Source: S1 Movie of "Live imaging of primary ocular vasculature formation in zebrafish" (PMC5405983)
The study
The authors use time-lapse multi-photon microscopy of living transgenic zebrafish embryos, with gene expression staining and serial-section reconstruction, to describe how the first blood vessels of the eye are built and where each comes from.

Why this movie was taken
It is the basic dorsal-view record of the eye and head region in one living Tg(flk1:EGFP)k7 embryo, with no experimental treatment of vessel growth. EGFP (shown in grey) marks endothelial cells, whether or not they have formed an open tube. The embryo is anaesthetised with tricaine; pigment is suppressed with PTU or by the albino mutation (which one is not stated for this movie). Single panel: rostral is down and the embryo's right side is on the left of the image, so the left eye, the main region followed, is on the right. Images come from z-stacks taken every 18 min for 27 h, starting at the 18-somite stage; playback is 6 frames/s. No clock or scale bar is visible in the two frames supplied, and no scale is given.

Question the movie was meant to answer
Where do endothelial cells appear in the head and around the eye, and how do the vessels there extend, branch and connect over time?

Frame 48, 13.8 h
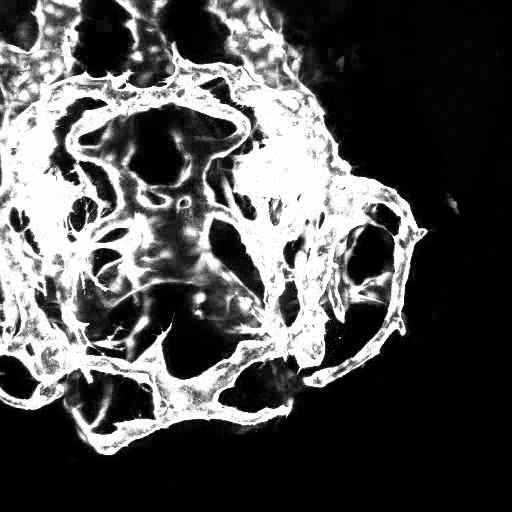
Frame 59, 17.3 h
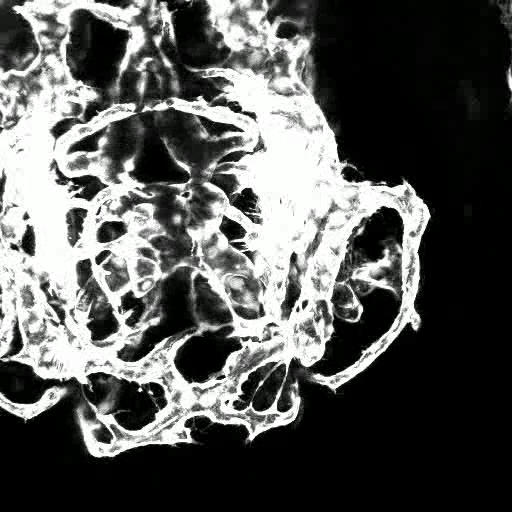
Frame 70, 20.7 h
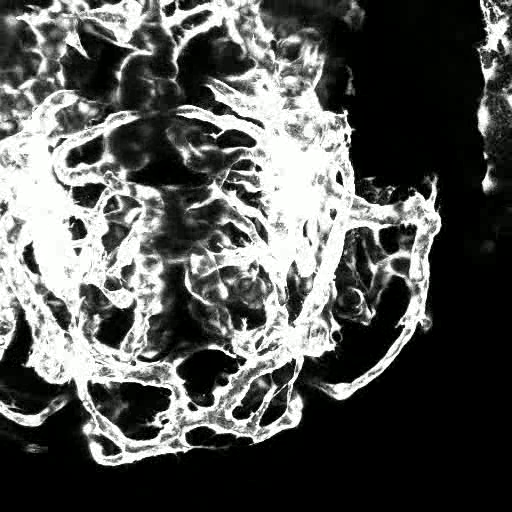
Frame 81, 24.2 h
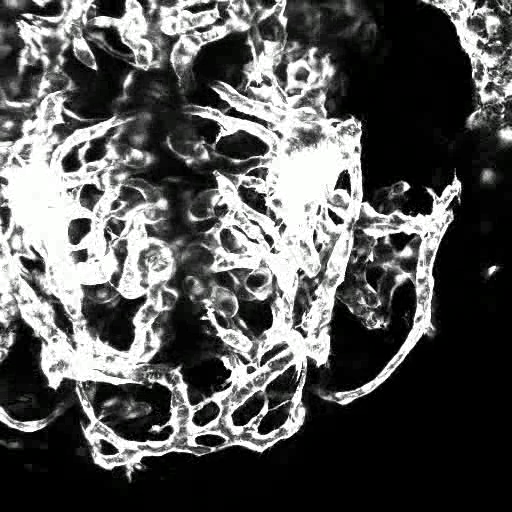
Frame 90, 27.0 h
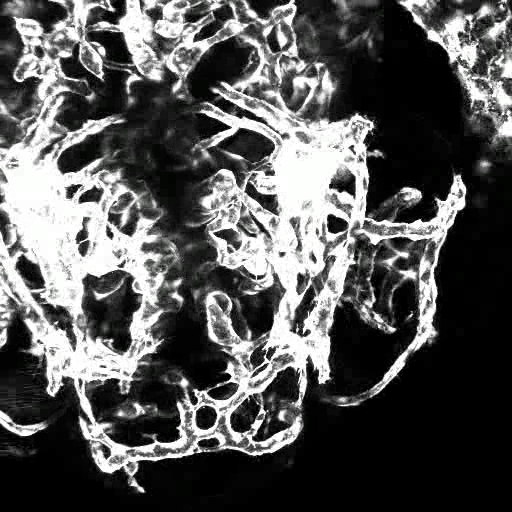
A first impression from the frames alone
A filopodial tip touches a round vessel profile, then the sprout swells into a blunt sac pressed against it. Seen: at 23.9 h a narrow sprout with a branched bright tip points at a rounded, thin-rimmed profile. The tip reaches its edge at about 24.2-24.5 h. By 25.4-26.1 h the tip process is reduced and the sprout behind it is a wide sac with paired edges abutting the profile. By 27.0 h the round profile sits like a cap over the sac's end. Inference: this may be an anastomosis in which contact precedes inflation of a lumen up to the junction, with two blind hollow ends docking. Established: lumens can expand into connecting sprouts under blood pressure, but contact by a cap-like partner is worth resolving. The notes describe the sac but not its partner. Overlap in depth could create the apparent contact.

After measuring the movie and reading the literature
Growing vessel overlaps a round vessel, docking unproven
In one fish embryo's brain, a growing vessel meets a round neighbouring vessel in the image and then lies partly across it, which looks more like overlap at different depths than two blind ends docking, though the depth images that could decide are not available.

The decisive tests could not be run: the z-stack, a junction marker and a blood tracer are absent. What follows rests on one event in one embryo.

Late in the movie a sprout near the left rostral junction of the brain grows toward a round vessel outline. The first reader saw its tip touch the outline, the sprout swell, and the outline sit on it like a cap, and proposed contact before lumen inflation with two blind ends docking.

The sequence of shapes is largely there. The tip points at the profile at frames 80-81 and meets it in the image at 82-83. The body lengthens from about 33 to 52 pixels and widens from about 12 to 20, while the tip process disappears.

The order of lumen and contact is unresolved. A dimmer centre appears before contact at two of three stations in frame 79 (one doubtful) and one of three in frame 80. It is absent by the same measure at frames 81 and 82, and becomes clear at frame 83, after contact. That timing partly favours the first reader. A hollow-looking profile stood at the same root at frames 72-74, but continuity is unproven.

Docking is not supported. The tip lies over the profile's side. At frames 88-90 the sac wall crosses a circle fitted to the free rim, and a ridge remains near the hidden rim's position inside the sac. It beats every control arc in two of three frames, clearly in frame 89; frame 90 may include the sac wall, and frame 88 does not beat the largest control. Crossing outlines suggest vessels at different depths. Frames 84-87 look more like a shared boundary. A dim line from the round profile to the sprout's root weakens the idea that it is a blind end.

In S5, the one sprout followed swelled from 15 to 41 pixels with its tip still 13-30 pixels from the next bright object where measurable. So swelling does not always require contact; its cause is untested. S2 and S3 could not test the event.

Figures 3 and 4, drawn from this embryo, end near 13.5 h, and the text does not mention the event. The nearest opened paper reports filopodial contact followed by lumen formation in zebrafish brain capillaries; pockets at contacts are also known. Nothing here is demonstrably new.

Verdict: overlap in projection of an ordinary sprout about 60%, real anastomosis about 28%, contact-first docking about 8%.

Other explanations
1. Real anastomosis with the round vessel, order of lumen and contact left open (about 28%). For: tip meeting, loss of tip process, shared boundary at 84-87. Against: outlines cross at 88-90; no opening in the dividing line by the last frame.
2. The first reader's version: contact, then lumen inflation, with two blind hollow ends docking (about 8%). For: clear dark centre at 2 of 3 stations only from frame 83, after contact, against 0 of 3 at frames 81 and 82. Against: a smaller dark centre at 79 (2 of 3 stations, one doubtful) and 80 (1 of 3); a blind partner is not shown, and a dim line leaves it; S5 sprout swelled without contact.
3. The round profile is a kugel (spherical endothelial cyst) rather than a vessel section (under 10%; may co-exist with the others). For: round thin rim. Against: dim double-lined stalk; another ring profile nearby fits tubes seen end-on.
4. Drift, tilt or display scaling alone (about 4%): the body lengthens relative to its root and neighbours, but tilt may add to the overlap.

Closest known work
Nearest, PMC6242933 (passages opened): zebrafish hindbrain capillary sprouts extend filopodia, make cell-cell contacts at about 36 hpf, and start lumen formation about 2 h after contact. Same: brain sprouts, filopodial contact, similar age. Differs: hindbrain, with Wnt and junction reporters and tracer; here one unresolved event without depth. Nothing is left as demonstrably new; only the cap-like appearance is not described there in the passages read.
PMC8380458 (passages opened): filopodial contact, junctional ring, luminal pocket later joined to the nascent lumen, in 4-6 h; this would cover a real join.
PMC11841990 (passages opened): cites inverse blebbing (Gebala 2016, not opened) and hydrostatic pressure in lumen expansion.
PMC10110397 (passages opened): kugeln on cerebral vessels at 52-100 hpf; here a stalk and a younger embryo.
PMC4678116 (passages opened): general review. PMC12702683 and PMC6557217 not opened, search abstracts only.

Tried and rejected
Contact as a necessary trigger of swelling: not needed in 1 of 1 S5 sprout followed; for the event itself the timing is mixed, because clear hollowing at most stations comes at frame 83, after contact, so it is disfavoured but not refuted. Simple abutment: circle fit and ridge test with sliding-arc null favour crossing at 2 of 3 frames, not at frame 88 against the null maximum. Fits at 82 and 84 not relied on. Right brain: too crowded to find a matched event. S2 stops at 15 h; S3 saturated. S5 widths after frame 32 include other branches and were dropped. My first draft said the sprout was hollow before contact without giving the stations that disagreed; that is corrected here.

